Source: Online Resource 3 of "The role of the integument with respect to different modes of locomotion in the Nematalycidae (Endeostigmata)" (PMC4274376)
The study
The authors compare the body surface of several genera of worm-like soil mites by low-temperature scanning electron microscopy, and film live Osperalycus tenerphagus to see how these mites move. The body is long and soft, ringed by fine folds (annuli); legs I-II are near the front, legs III-IV are set well back, and a long posterior region (opisthosoma) lies behind the genital region and ends at the anus.

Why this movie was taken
It is one of the recordings of live mites on soil, and shows a protonymph (an early nymphal stage); other recordings show a protonymph or later stages. The mite was collected by soil flotation, placed on a small chunk of its native silty clay loam from Columbus, Ohio, and filmed through a stereomicroscope with a digital camcorder. Single view, no stain or marker: the mite is the pale elongated body, the soil is brown. No clock or scale bar is visible in the two frames seen; playback speed and scale are not stated. Adult body length is about 0.6 mm.

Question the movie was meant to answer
How does a protonymph move on soil, and what do the different parts of its body do as it moves?

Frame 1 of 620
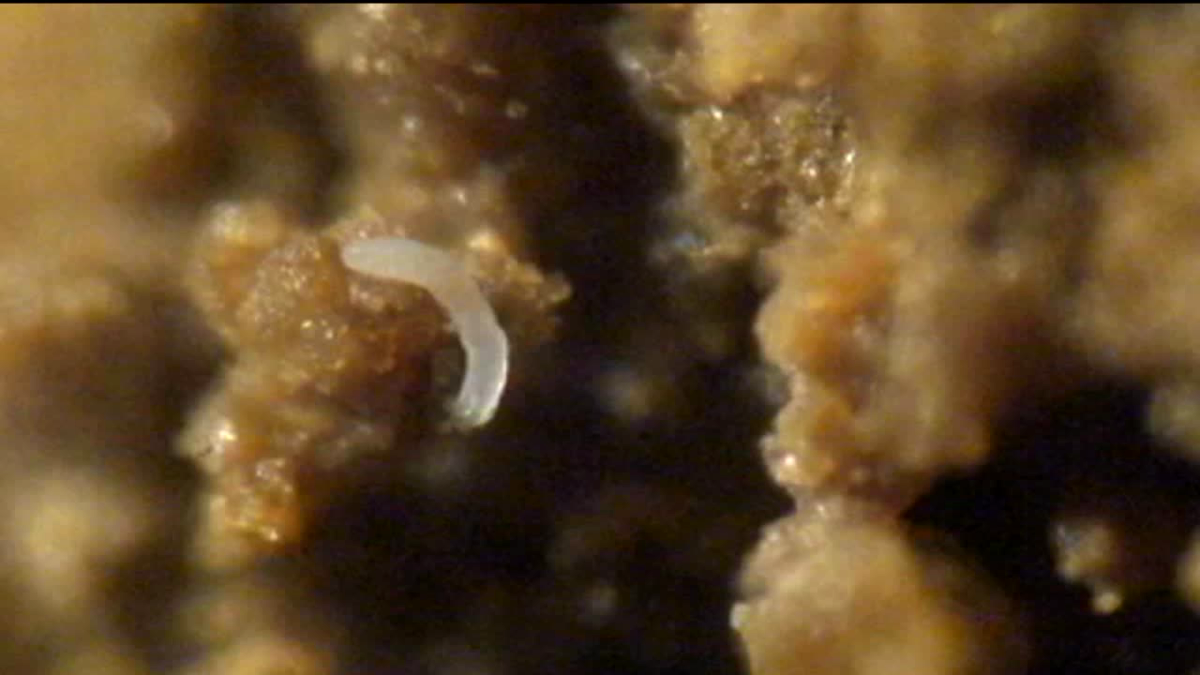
The mite is a soft-bodied soil dweller built for the pores between mineral grains. Its flexible, finely ringed cuticle encloses pressurised body fluid, so in animals of this design muscle contraction in one region can be offset by lengthening or widening elsewhere. The short legs, with I-II near the front and III-IV set well back, can add grip, while the long opisthosoma could act as an anchor, a pusher or a passive trailer. In acariform mites generally, the protonymph is the first stage with a fourth leg pair. The recording can test how legs, trunk bending and length changes share the work on natural soil.

Here the protonymph bridges the edge of a soil crumb, one end resting against the grains and the other reaching over a dark pore. The trunk curves smoothly without kinking, which fits a pliable, fluid-supported body. The free end carries small, translucent projections, probably legs and mouthparts, so it is likely the head, leaving the smooth, blunt end on the crumb as the opisthosoma. If so, the rear may be holding the animal while the front explores the gap. A single frame cannot show whether the mite is moving, and the individual annuli are not resolved.

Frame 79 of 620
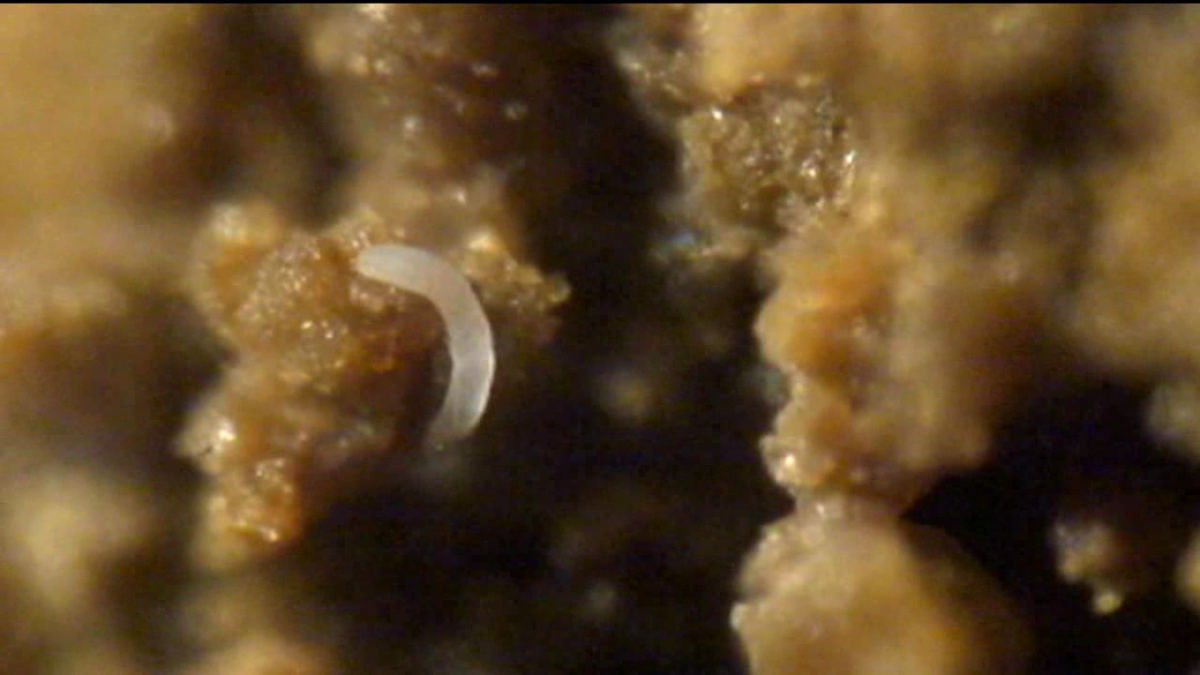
The protonymph is creeping forward slowly, with its rear following its front along nearly the same curved path. The blunt rear slides a short way off its resting place on the grains, while the leading end moves deeper into the pore and swings back toward the crumb wall. This advance of both ends weakens my suggestion that the opisthosoma is a fixed anchor; it is at least partly drawn or pushed along.

The trunk also changes shape: a narrow waist, clearest early on, gives way to a smoother, fuller bend by about the middle of the interval. The waist lies beside small projections on the inner side of the bend, probably legs III-IV, so it falls in the metapodosomal and genital region, whose constriction is the subject of another recording in this study. Probably local muscle contraction pinched the pliable cuticle, and relaxation let body fluid refill that region, though a twist of the trunk could look similar.

At the front, a thin, translucent appendage reaches fully ahead of the head and folds back twice, about 30 frames apart. This is probably a leg I or II feeling for footing. Whether any leg grips is unresolved, so the source of thrust remains open.

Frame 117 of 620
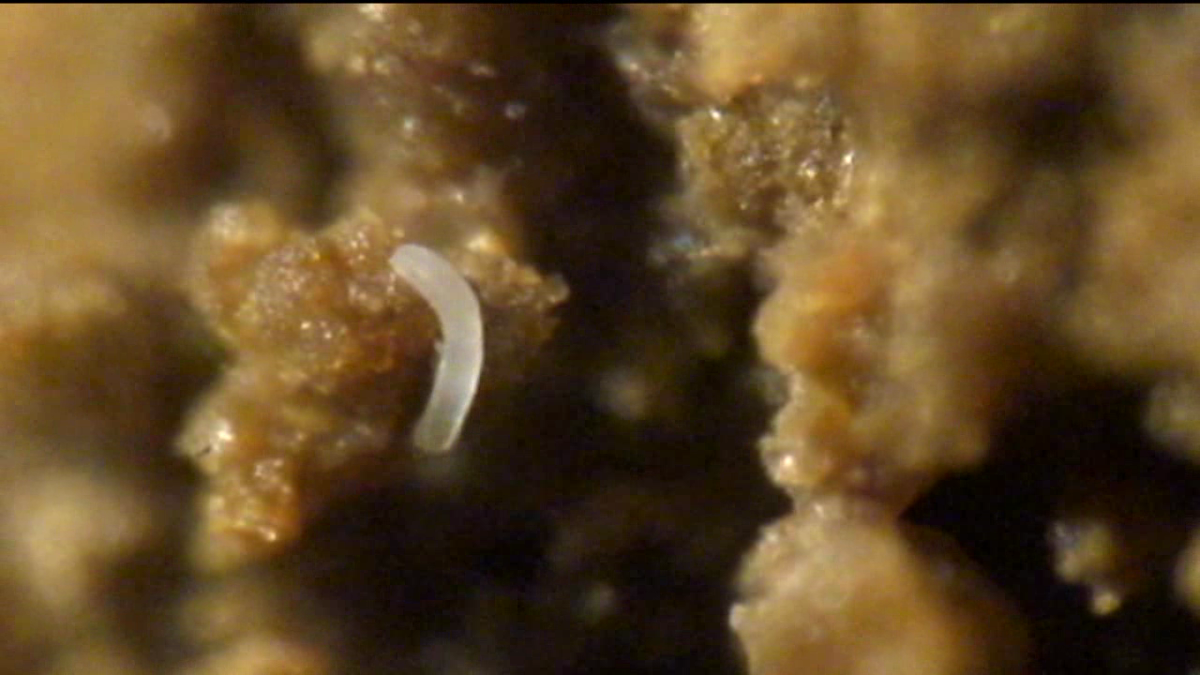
The protonymph is now bringing its rear up behind a nearly stationary front. The opisthosoma stays on the grains at first, then slides forward along the body's own curve in the middle of the interval and slows again. The head end gains little ground over the same time, so the visible trunk becomes shorter and its bend opens. Probably longitudinal muscles shorten the body and gather the rear forward, but tilting into the pore could also shorten it in this view, and no matching widening is clear.

This staggered advance suggests extension at the front followed by recovery of the rear, with the opisthosoma holding briefly and then being released. At the head end, pale projections appear and withdraw, including a rounded one shortly before the interval ends, probably legs I-II or mouthparts probing. A small projection at mid-body on the crumb side, probably legs III-IV, may provide the hold, though contact is not resolved.

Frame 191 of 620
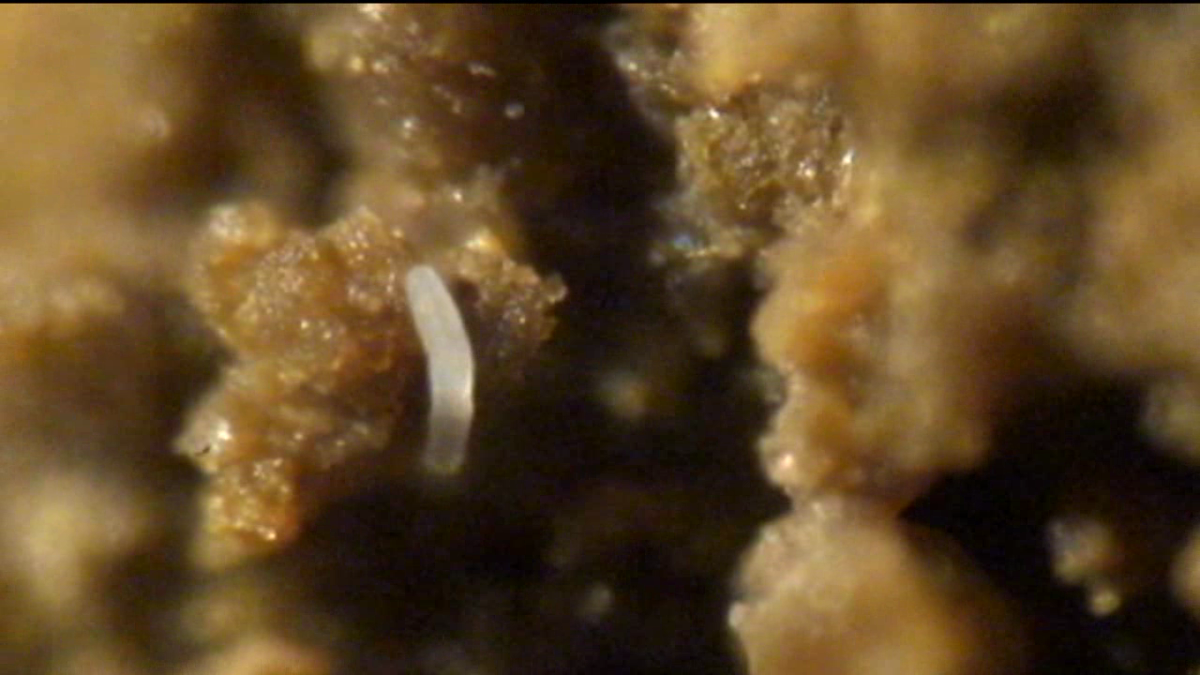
The protonymph makes another staggered advance. Its head end first reaches farther into the pore, helped by forward sliding of the whole trunk, then stops gaining ground while the rear keeps creeping forward. The trunk straightens, and its visible length falls by nearly a tenth in the second half of the interval. This resembles the earlier front-then-rear order, but the loss has a different place. A small step on the outer edge, just ahead of legs III-IV, advances as far as the rear does, so the trunk behind it keeps its length; the part ahead of it loses about a fifth. Probably the front is turning down into the pore and being foreshortened, rather than the rear being gathered up by contraction.

Early on, a small pale projection appears at the head and is withdrawn, probably a front leg probing. The tip later swings away from the crumb wall, which unequal muscle contraction along the two sides could produce. The front third also dims behind a fairly sharp boundary. This boundary shifts much less than the mite does, so it is probably the edge of soil shade that the animal crosses.

The mid-body projections, probably legs III-IV, stand out twice with a retraction between, about 25 frames apart, while moving forward with the trunk. That fits stepping better than a fixed hold, though contact is not resolved.

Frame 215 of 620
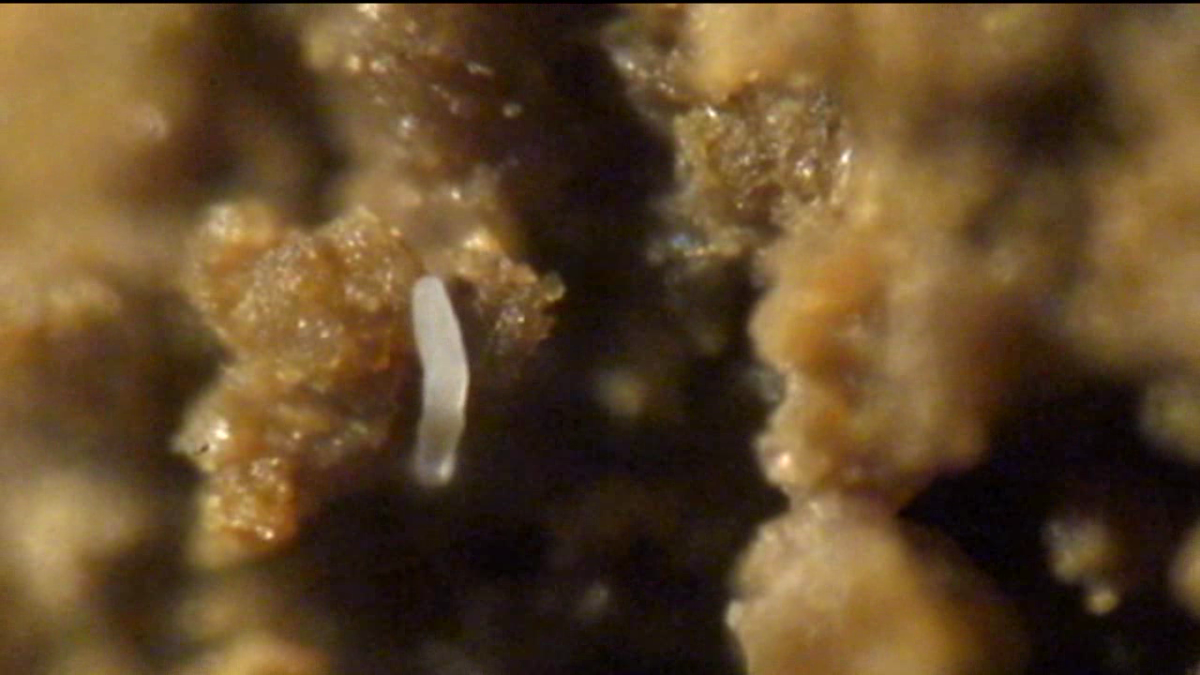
The protonymph pauses almost completely, then glides deeper into the pore with front and rear moving together. Neither end gains much at first. Later, the opisthosoma slides off its resting place at about the same pace as the head end advances, so visible body length hardly changes. Unlike the earlier front-then-rear advances, this short glide needs no obvious lengthening and shortening of the whole body. Legs could be pulling out of view, or small local contractions could be passing along the trunk, but neither is resolved.

The head end also swings back toward the crumb wall, deepening the bend slightly near mid-body. Unequal longitudinal muscle contraction probably steers it, perhaps to find new footing. As the tip advances it brightens while a dim band remains behind it, at nearly the same place on the soil, so the darkening is probably shade that the mite is passing through. Brightness therefore says little about tilt, and a front turned down into the pore remains a good explanation for the earlier loss of visible length.

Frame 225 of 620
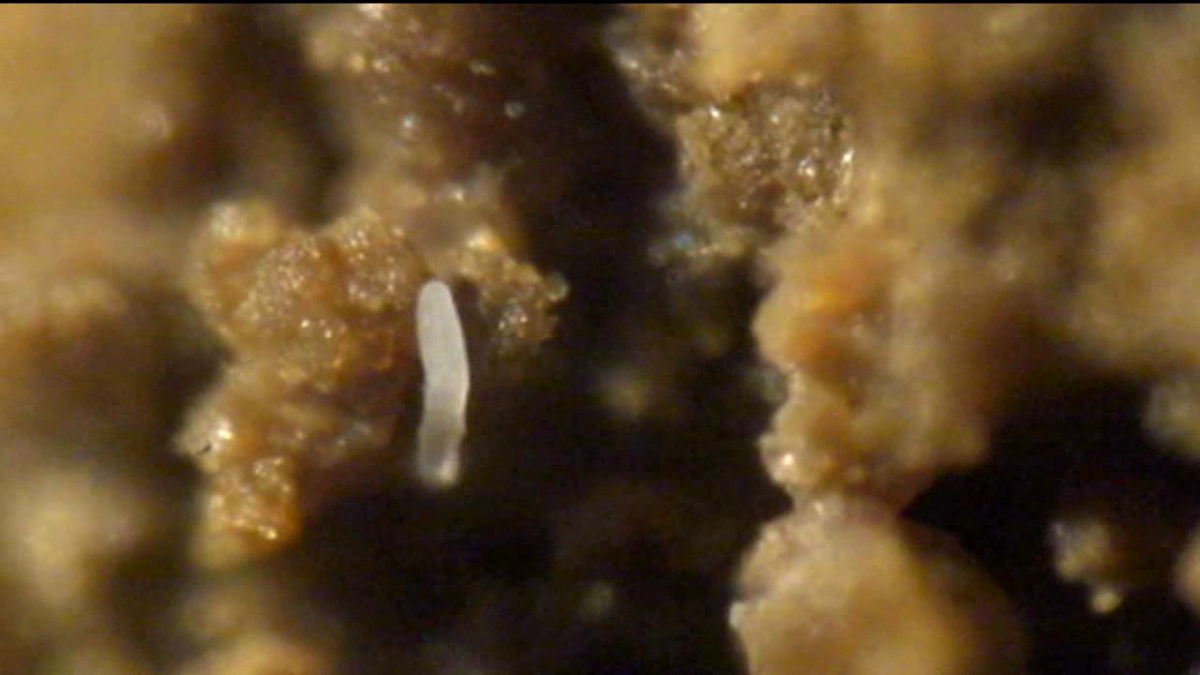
The protonymph nearly pauses again, with little net progress into the pore. The opisthosoma creeps forward only slightly, while the head end finishes close to where it began, so the previous joint glide has stopped. The tip appears to draw back a little and then reach out again. That might be a brief probing movement of the front or its appendages, but it is small enough that blur at the shaded tip could exaggerate it.

The trunk keeps its bend and almost its full visible length, so body fluid and muscle tone probably hold the posture between advances. The small step on the outer edge remains at the same distance from the rear tip, even though the shade edge now lies elsewhere on the body. It therefore belongs to the animal, probably a fold or shoulder of the soft cuticle just ahead of legs III-IV, rather than a shadow or a front leg. Faint projections on the crumb side at mid-body fit legs III-IV, but no stepping or grip is resolved.

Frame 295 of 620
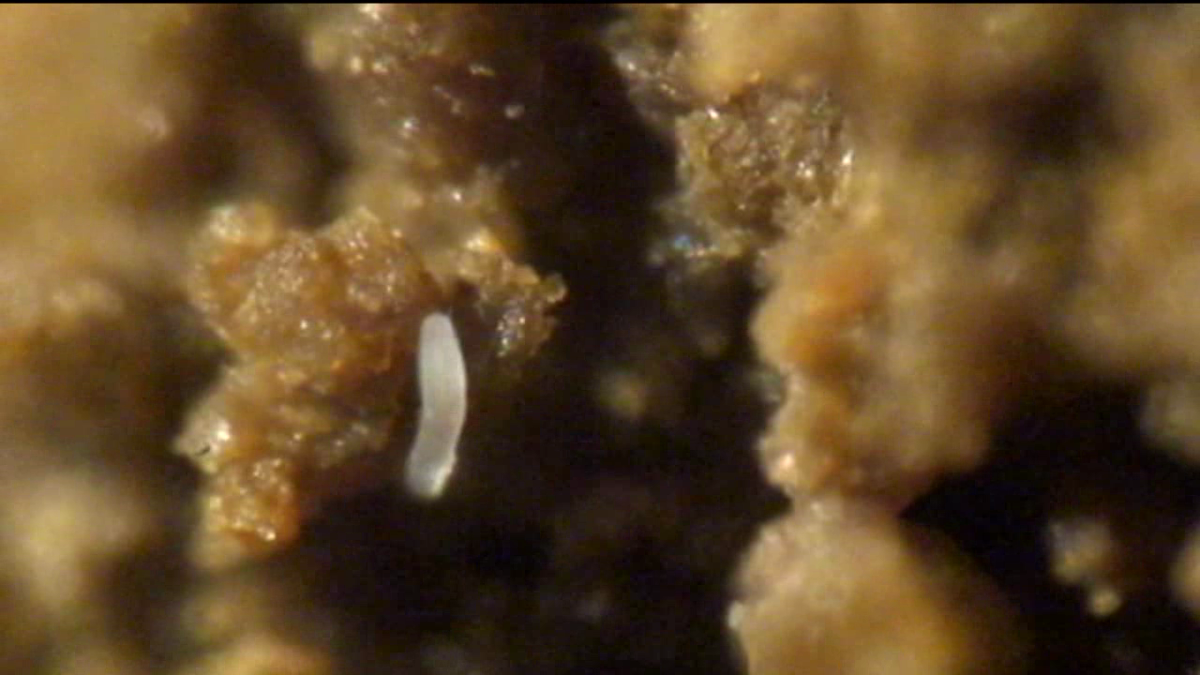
The protonymph moves its rear and mid-body forward into the pore together while the visible head gains less ground, then bends and almost stops. The opisthosoma slides off its last visible contact with the crumb during the first half of the interval, and visible body length falls by roughly a tenth. The fold on the outer side, just ahead of legs III-IV, keeps almost the same distance from the rear tip, while the part from fold to head tip loses about a third. The loss is therefore mostly in the front. Its edges are also blurrier than those of the rear, and the trunk does not widen, so the front is probably turning down into the pore rather than waiting for the rear to be drawn up. The rear behaves as a trailing part, not a lasting anchor.

On the crumb side, a thin appendage at mid-body extends and folds away once early in the interval. It stands at the level of the projections seen before, so it is probably leg III or IV making a step or a probe; contact is not resolved.

The head end first swings slightly away from the crumb wall, then back toward it, and the trunk keeps this stronger bend through the final near-pause. Unequal muscle tone probably steers and holds it against body fluid pressure. The fold now stands out as a bright bump on the outer side.

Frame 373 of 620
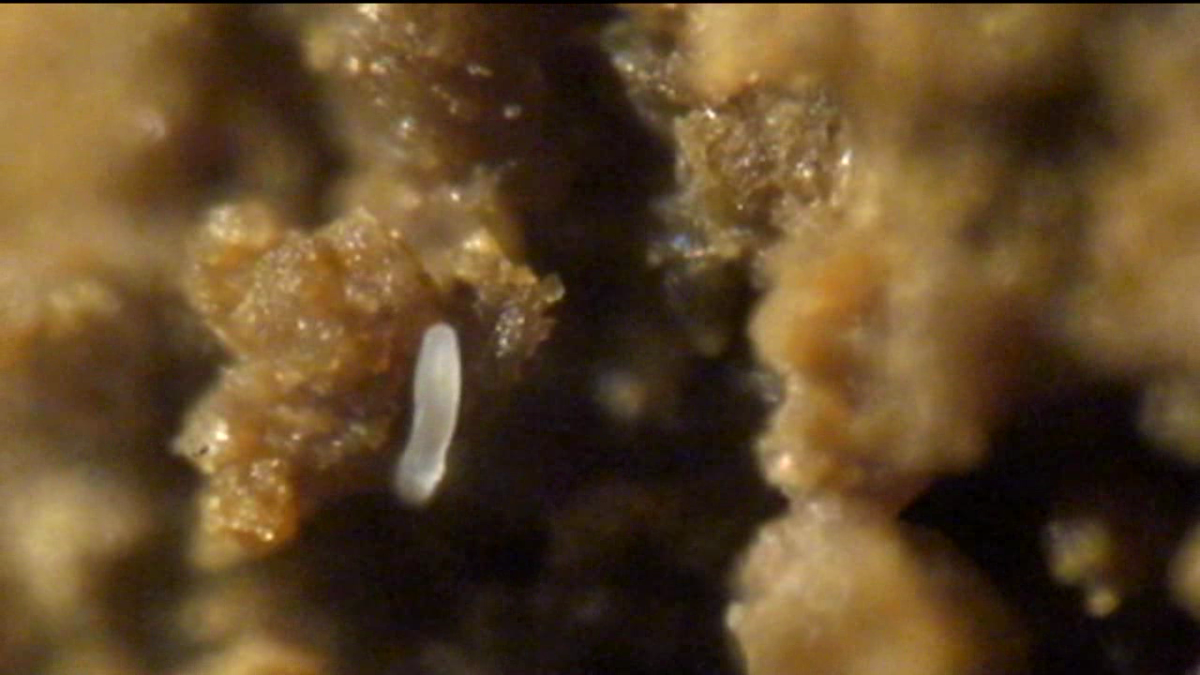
The protonymph completes a shortening and lengthening cycle, this time beginning with withdrawal of the head. The head end draws back while the opisthosoma stays in place. The rear then slides forward as the front holds back, leaving the visible body roughly 15% shorter. Next, the head reaches out quickly, ending slightly beyond its starting point and closer to the crumb wall, while the rear gives back almost none of its gain. This order differs from the earlier front-then-rear advances.

Here the trunk itself takes part. The stretch from the rear tip to the outer fold shortens by about a tenth and then regains its length, whereas the front ahead of the fold loses visible length early and does not recover it. Probably longitudinal muscles shorten the trunk, then relax as fluid pressure re-extends it and carries the front onward. No matching widening is clear, so bending in depth could contribute, and the lasting loss in front fits a head turned deeper into the pore.

The rear's near-stillness during the reach suggests that something behind the head resists backward slip, possibly legs III-IV or cuticle against soil. A small projection shows at the level of those legs on the crumb side just before the reach, but no contact is resolved.

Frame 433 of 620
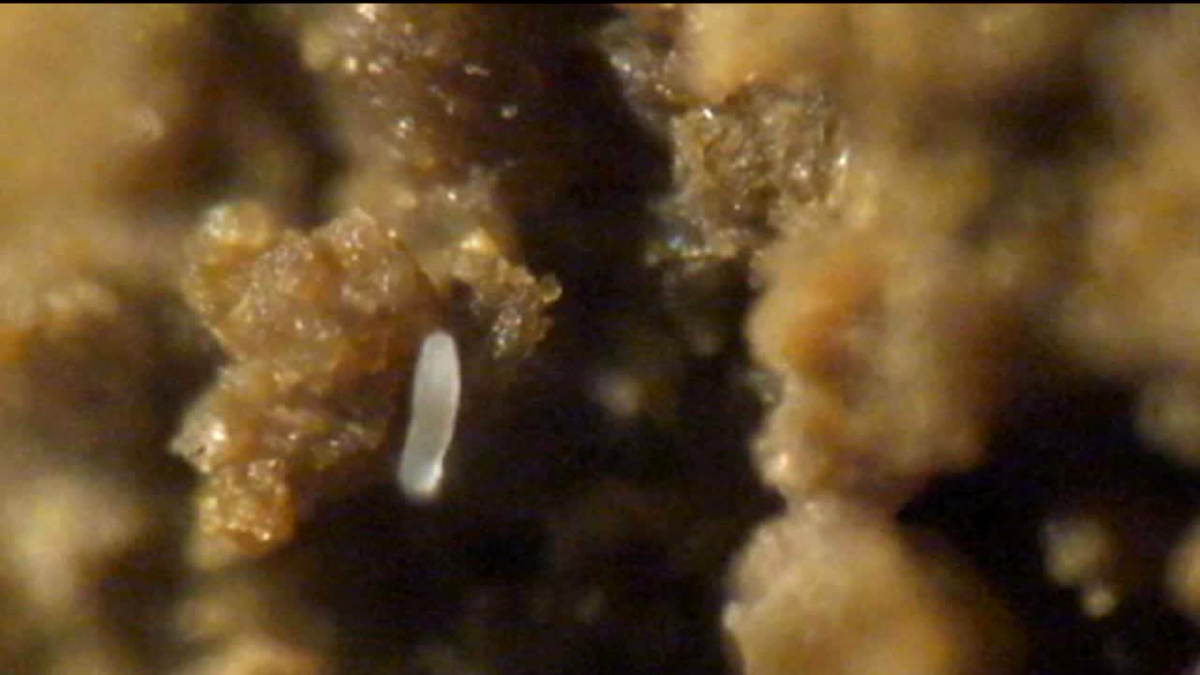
The protonymph begins another small shortening, but this time the head has not reached out again. The opisthosoma slides forward mainly in the first third, while the head end swings slightly away from the crumb wall and draws back a little. The visible body loses about 5%, then almost holds still as the head drifts partway back toward the crumb.

The stretch from rear tip to outer fold shortens by only a few percent as the rear slides, then largely regains its length. The part ahead of the fold ends about a fifth shorter, so much of the lasting loss lies in the front. Longitudinal muscles may briefly shorten the trunk, but the front is probably also tipping deeper into the pore. The trunk keeps its width, though a change this small could widen it too little to see.

The tip and the bright outer fold grow brighter rather than dimmer. Because the mite is crossing patches of light and shade on the soil, this does not argue against a dip. Net progress is minimal, and no leg stepping is resolved.

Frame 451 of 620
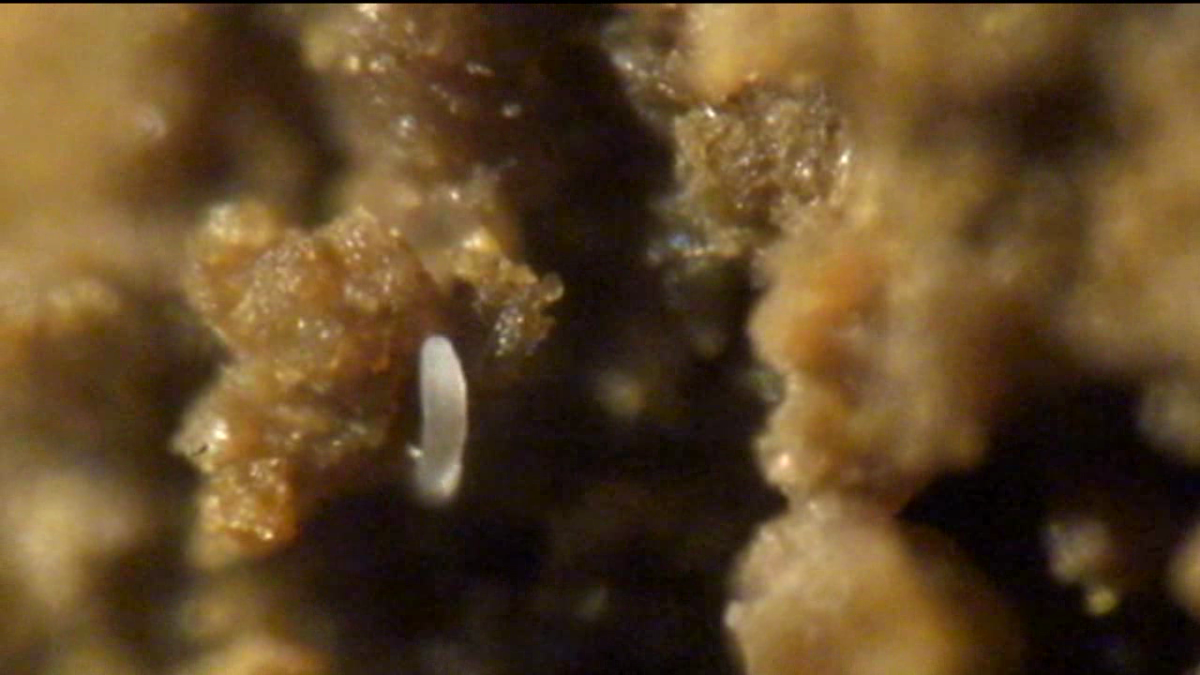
The protonymph is now steering rather than making a clear advance. Its head end swings steadily away from the crumb wall while the opisthosoma stays almost in place and body length changes little. The trunk reshapes into a simple bow, concave toward the crumb. Longitudinal muscles on the two sides probably contract unequally, with body fluid keeping the trunk firm. The earlier shortening has therefore still not been followed by a clear re-extension.

In the second half, a thin, pointed appendage swings out on the crumb side. It lies only about a third of the visible body length behind the head tip, but at nearly the same distance from the rear tip as the mid-body projections seen from the start. It is therefore probably leg III or IV, and the visible front has become short because it is turned into the pore. The leg's tip stays nearly still for several frames as the trunk moves away, which could mean it is braced against soil, but contact and thrust are not resolved. The outer fold becomes less prominent at the same time, as it would if the body straightened on that side or rolled slightly.

